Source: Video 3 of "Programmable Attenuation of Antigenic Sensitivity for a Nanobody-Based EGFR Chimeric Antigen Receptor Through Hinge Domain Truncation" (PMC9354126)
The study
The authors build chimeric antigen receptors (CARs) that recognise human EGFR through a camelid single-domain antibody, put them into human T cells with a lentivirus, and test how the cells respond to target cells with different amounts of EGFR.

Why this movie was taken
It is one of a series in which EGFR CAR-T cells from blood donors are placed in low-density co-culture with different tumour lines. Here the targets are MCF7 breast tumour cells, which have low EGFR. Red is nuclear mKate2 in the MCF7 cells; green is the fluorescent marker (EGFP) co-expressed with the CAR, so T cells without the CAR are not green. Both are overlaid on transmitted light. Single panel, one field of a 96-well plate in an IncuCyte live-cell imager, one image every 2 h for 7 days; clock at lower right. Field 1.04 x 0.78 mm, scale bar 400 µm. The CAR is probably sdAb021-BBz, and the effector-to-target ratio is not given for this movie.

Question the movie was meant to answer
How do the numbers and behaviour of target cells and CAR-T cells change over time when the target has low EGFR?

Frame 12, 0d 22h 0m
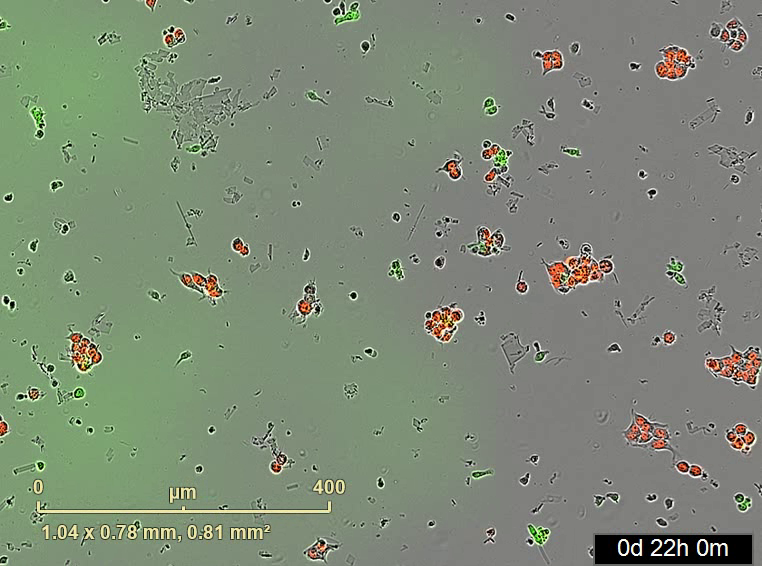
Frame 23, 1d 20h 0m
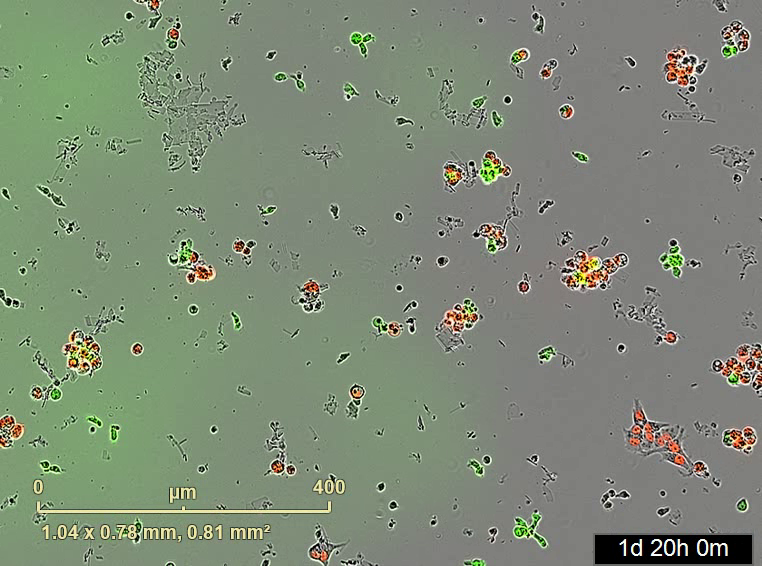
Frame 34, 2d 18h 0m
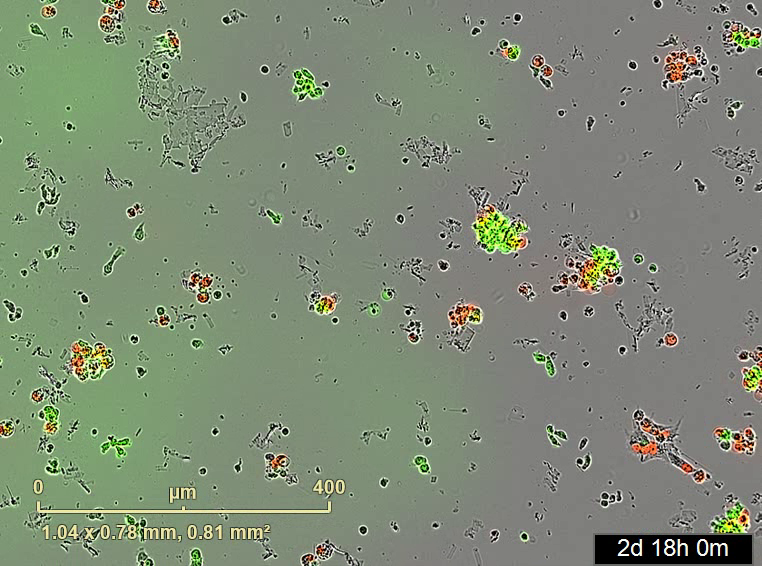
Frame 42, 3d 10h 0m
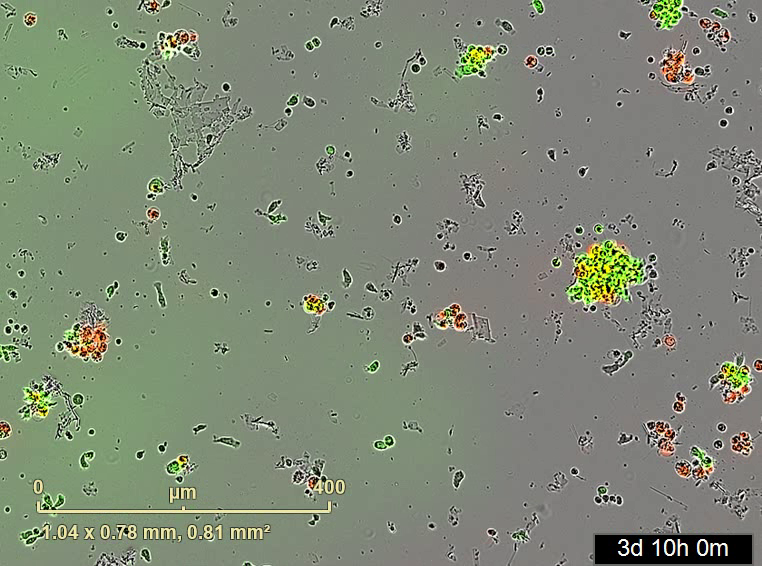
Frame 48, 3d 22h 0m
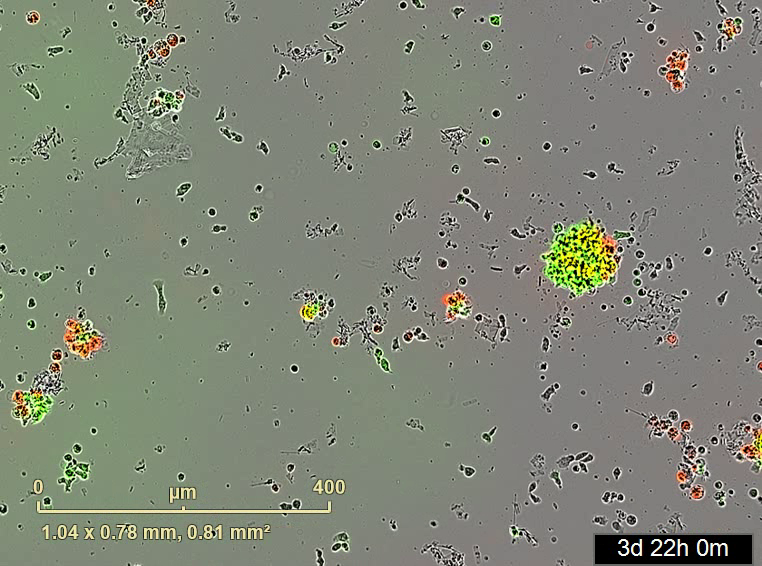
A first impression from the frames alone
A whole spread island retracts before contact, then lets go together with few CAR-T cells on it. Seen: the island begins to retract about 16 h before the first visible EGFP-positive contact (2d 18h). It then changes from flat to a group of round cells between 3d 0h and 3d 4h, when only one or two EGFP-positive cells are evident on it. Most mKate2 nuclei are retained. Inference: loss of adhesion appears to come before, and to be separable from, nuclear loss, and it affects more cells than are touched. A soluble factor such as IFN-gamma or TNF, or mechanical failure passed through cell-cell junctions, could explain this better than one-by-one killing. Poor culture adhesion and unseen EGFP-poor T cells are alternatives.

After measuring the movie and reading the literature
Tumour island rounds up after T-cell contact
One flat patch of breast tumour cells balls up within about 4 h with only one or two glowing engineered T cells seen on it, but its outline did not measurably shrink before they arrived; T-cell attack is the likeliest cause, though the cause was not tested.

The tests that would settle the cause cannot be run: no movie shows MCF7 alone or with mock T cells, and nothing here uses conditioned medium, cytokine blockade or a death dye. What follows is one island in one movie.

The first reader claimed that the last flat MCF7 island retracts as a whole about 16 h before any CAR-T contact, then lets go together with few CAR-T cells on it.

The letting-go is real. The island is flat at 72 h and a group of round cells at 76 h. Footprint falls from 6,840 um2 at 70 h to 5,105 at 74 h and the halo of rounded cells roughly doubles by 78 h. One green cell is on the island from 66 h and another touches the distal cell at 72 h.

The early whole-island retraction is not found. From 46 to 64 h the footprint has no downward trend, and a second mask agrees. Both catch the later collapse, though a smaller change could hide behind attached T cells. What does happen at 48-54 h is local: two MCF7 cells round and nuclei bunch, with no green cell on them. This counts against a purely green-contact account. Dark T-cell-like bodies touch the island at 50, 52 and 56-58 h, but the first cell began rounding at 48 h. Dark bodies outnumber green ones in 8 of 8 sampled frames; whether they carry the CAR is unknown.

Contact-dependent attack is my preferred reading, at about 60%. In 3 of 3 MCF7 islands examined, a green cell was present before the whole island rounded, at 20-26 h in two and 66 h here. These different times in shared medium argue against a global soluble signal without excluding local priming. In one SKOV3 island, neighbours of an attacked cell stayed flat for hours. Against my reading, one lung-tumour island rounded before green was visible on it, and most of the 8-10 MCF7 cells here were never seen touched. Poor adhesion is less likely, since mock wells in Supplementary Fig. 6B hold many spread MCF7 islands, but that is another experiment.

Loss of adhesion before nuclear loss is undecided: red area drops as the cells round.

The paper reports MCF7 killing and plots counts, not island behaviour. The nearest work opened describes delayed, multi-hit and serial killing; proximity-dependent bystander killing and MCF7 confluence loss are also published. Only the description of this island's collapse is left as new. I score it low.

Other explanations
(1) Soluble factor (IFN-gamma/TNF) as main cause, about 15%. For: more cells round than are seen touched; two round before green contact. Against: 3 of 3 MCF7 islands round at different times in shared medium (about 26-38 h for two, 74 h for this one); this island gained or held area to 70 h; in one SKOV3 island, neighbours of an attacked cell stayed flat for hours. A dose threshold or cytokine priming near T-cell clusters would also give different times, so this is not excluded. 
(2) Mechanical peeling after one cell is hit, as main cause, about 15% (also a likely contributor). For: coherent 2-4 h collapse. Against: no force or junction evidence; the SKOV3 island did not collapse as one. 
(3) Poor MCF7 adhesion, about 10%. For: most MCF7 here never spread. Against: Suppl. Fig. 6B mock wells at 4 d hold many spread compact islands (with some rounded), 45CD8h CAR wells ragged ones; different experiment (28z CAR, one still each). 
Mitotic rounding may explain the central early cell; the top one stays rounded to 72 h, which argues against it. 
Imaging artefact: under 3%; shape, halo and area all change over successive frames.

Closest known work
Nearest, PMC8410835 (opened): CTL kill solid-tumour cells by accumulated sublethal hits with long lags, and a single CTL serially kills neighbours; same: delay after contact, one T cell affecting several cells; differs: melanoma, damage reporters, no island rounding. PMC5570333 (opened): EGFR BiTE-activated T cells kill EGFR-negative bystanders only when near; cell-free supernatant and IFN-gamma/TNF not cytotoxic in their lines; differs: bispecific antibody, other lines, death not adhesion. PMC10599594 (opened): anti-CD19 CAR-T on MCF-7(CD19+), gradual loss of monolayer confluence over 7 days, TNF raised days 3-5; differs: CD19 target, population readout. PMC9647090 (opened): flat adherent tumour cells resist killing more than round ones; differs: microwells. PMC10165398 (not opened, abstract): partial adhesion loss triggers interphase rounding; no immune cells. Left as new: only the description of one MCF7 island collapsing within about 4 h, with no mechanism.

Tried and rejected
Footprint by two masks for early retraction: none found, collapse at 74 h found by both. Rise of footprint after 80 h is T cells and debris, not respreading; the rebound at 76 h (5,679 um2) is probably attached bodies. Green-excess map for EGFP contact before 66 h: none on the island, though nearby green cells are detected; the 'distance 0' at 64 h in a check is a neighbour joined to the mask. Nucleus counting rejected as unstable. Synchrony test for a global soluble signal: 3 islands, not synchronous. Not run: any MCF7-alone, mock, conditioned-medium or cytokine-blockade comparison, as no such movie exists.

